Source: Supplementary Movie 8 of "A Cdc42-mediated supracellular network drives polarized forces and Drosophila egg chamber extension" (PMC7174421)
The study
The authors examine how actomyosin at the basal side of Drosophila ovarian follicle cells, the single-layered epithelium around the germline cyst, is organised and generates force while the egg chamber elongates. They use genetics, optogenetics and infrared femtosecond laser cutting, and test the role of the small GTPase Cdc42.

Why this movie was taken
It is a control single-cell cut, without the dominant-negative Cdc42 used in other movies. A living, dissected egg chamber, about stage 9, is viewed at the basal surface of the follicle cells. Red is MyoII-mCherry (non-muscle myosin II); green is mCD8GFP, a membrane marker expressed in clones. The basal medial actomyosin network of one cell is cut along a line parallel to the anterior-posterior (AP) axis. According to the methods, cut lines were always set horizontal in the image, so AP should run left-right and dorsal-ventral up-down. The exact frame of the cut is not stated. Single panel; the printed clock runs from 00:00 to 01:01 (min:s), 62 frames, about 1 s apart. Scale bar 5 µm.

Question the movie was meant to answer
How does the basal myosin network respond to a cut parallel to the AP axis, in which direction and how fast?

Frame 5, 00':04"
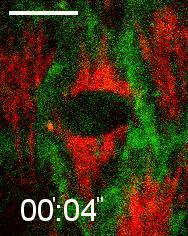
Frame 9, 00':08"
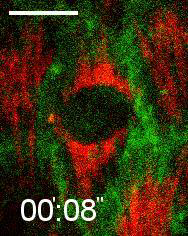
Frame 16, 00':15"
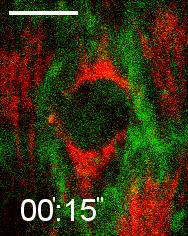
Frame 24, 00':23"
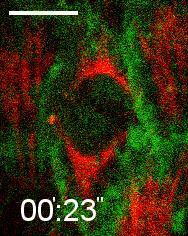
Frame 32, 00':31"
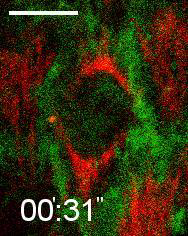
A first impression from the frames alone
The punctum makes two similar jumps, nearly a minute apart, instead of following the recoil. The punctum barely moves along DV during the fastest recoil. It shifts about 0.6 µm away from its stump between about 5 and 8 s, drifts slowly back, then shifts about 0.5 µm the same way at 59-61 s. A passive elastic link to the retracting stump should pull it the other way, starting at once. Delayed, discrete steps of similar size and direction suggest (inference) that a bond slips or breaks, letting material on the far side pull, or that a filopodium or vesicle moves by itself. At the last step its mCD8GFP fades, so the membrane and myosin parts may separate, or a different myosin spot may have replaced it.

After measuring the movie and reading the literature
A bright spot hops beside a laser cut
In one cut fly egg-chamber cell, one red-and-green spot beside the hole made two real half-micrometre hops a minute apart, and what moved it (its own transport, a membrane finger or a tether) cannot be told from this movie.

The basal stress fibres of one follicle cell were cut and the two halves of its myosin network sprang apart. On its left flank sits one small spot, bright in MyoII-mCherry and weaker in mCD8GFP. The first reader saw it hold still, hop, creep back and hop again.

Seen: that is correct, for one spot in one cell. It stays within about 1 px in frames 2-6 while the lower hole edge retreats 8-10 px. It then moves 0.63 µm up between frames 6 and 8, creeps back, and from frame 59 moves at least 0.61 µm up and right as the movie ends. Other steps never exceed 1.3 px. Left-side neighbours stay put. In both mid-hop frames the spot is single, narrow and full-brightness, unlike all eight simulated mixtures, so one spot is not replacing another. The final green loss is convincing only in the last frame.

Untested: what moves it. There is no organelle, microtubule or adhesion marker, and one pre-cut frame, so even dependence on the cut is unknown. Of five other movies, two have a comparable spot and neither hops: one is static, one follows the recoil with decaying steps.

Is it a slipping tether? At the first hop probably not in the visible strand: the strand lies 0.6 µm to the right, already extends past the spot, and is unchanged once the spot is subtracted. Its lower part is still at both hops, and the hole edge and upper corner show no step. But some measurements disagree. Without subtraction a short stretch shifts 1.3-1.5 px at both hops; at the second hop the strand beside the spot shifts 1.0-1.5 px even after subtraction, and one stretch of its right edge by 4 px. A local pull at the second hop therefore stays open.

I favour, at about even odds, a vesicle- or lysosome-like body moving by itself, consistent with basal vesicle traffic along planar microtubules in these cells (PMC12021295), although it is slower than that traffic. A membrane finger is the next candidate: the source paper shows filopodia recoiling or released after cuts.

The paper prints the spot unmarked in Fig. 6a, with a kymograph ending at 6 s. Supplementary Figs 10 and 11 give only recoil images and speeds. What is left as new is one unexplained pair of hops. Longer imaging before and after cuts, with lysosome, microtubule and adhesion markers in many cells, would decide.

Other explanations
1. Bond slip or release with far-side pulling (first reader), about 20%. For: discrete steps in a similar direction; the upper-left corner is recoiling upward just before hop 1; strand next to the spot may shift at hop 2. Against: strand beside the spot still at hop 1 after subtraction, lower strand still at both, no step in hole edge or corner; the upper corner does not move at hop 2. A dim tether cannot be excluded.
2. Filopodium tip or other membrane finger, about 23%. For: the paper shows post-cut filopodial recoil, stretching and late release; 21 or so of 31 juxtaposed filopodia recoil by the Fig. 7h bar (my reading of the plot). Against: no green shaft is seen; MyoII is not enriched at that contact zone.
3. One spot replacing another, about 2%: excluded by width and amplitude in 2 of 2 mid-hop frames.
4. Stage, focus or frame artefact, about 5%: left-side neighbours still, no splices or repeats. A local focus change is not excluded for the final green loss.

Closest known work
PMC7174421 (source; opened): nearest for the cut. Filopodia recoil or stretch after cuts and one tip is released minutes later. Same: margin of cut cells, DV, delayed. Differs: long green filopodia, not a compact red+green spot hopping 0.6 µm in 2-3 s.
PMC12021295 (opened): nearest for the motion. Vesicles tracked along a planar basal microtubule array in follicle cells. Differs: Nidogen/Rab10 cargo, no cut, about twice as fast.
PMC7263567 (opened): laser cuts of follicle-cell bonds, vertex displacement only.
PMC3931630 and PMC10085801 (not opened, abstracts): red tags kept in lysosomes; a lead only.
Left as new: only one spot's two hops next to a stress-fibre cut, without identity or cause.

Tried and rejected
- Drift: regional correlation with null intervals. Centroids of other membrane spots were too noisy (SD 1.1-2.3 px); the upper-left one shifted about 1.2 px the same way as both hops, within its noise, and correlation of that region gave a null-like 0.5 px.
- Hand-over: width and amplitude against simulated mixtures; MSE version dropped as biased.
- Strand still or moving: three versions. Spot-subtracted centres still at hop 1, small shifts at hop 2; unsubtracted centres shift at rows 128-132 only; right edge shifts at hop 2 rows 122-128. Right-edge values at hop 1 below row 128 (-6.1, +3.1 px) are unusable because the strand merges with the stump there, and the rigid-shift controls for hop 1 fail likewise.
- Recoil step: hole edge and corner smooth.
- Other spots: Movie 11 late steps mean -0.73, SD 0.56, extremes -1.96 and +0.2 px at 10 µm = about 69 px, no outlying hop; Movie 9 spot SD 0.57 px.
- Automatic seeding picked clock digits.
- Six searches found no report of such a hop after a cut.

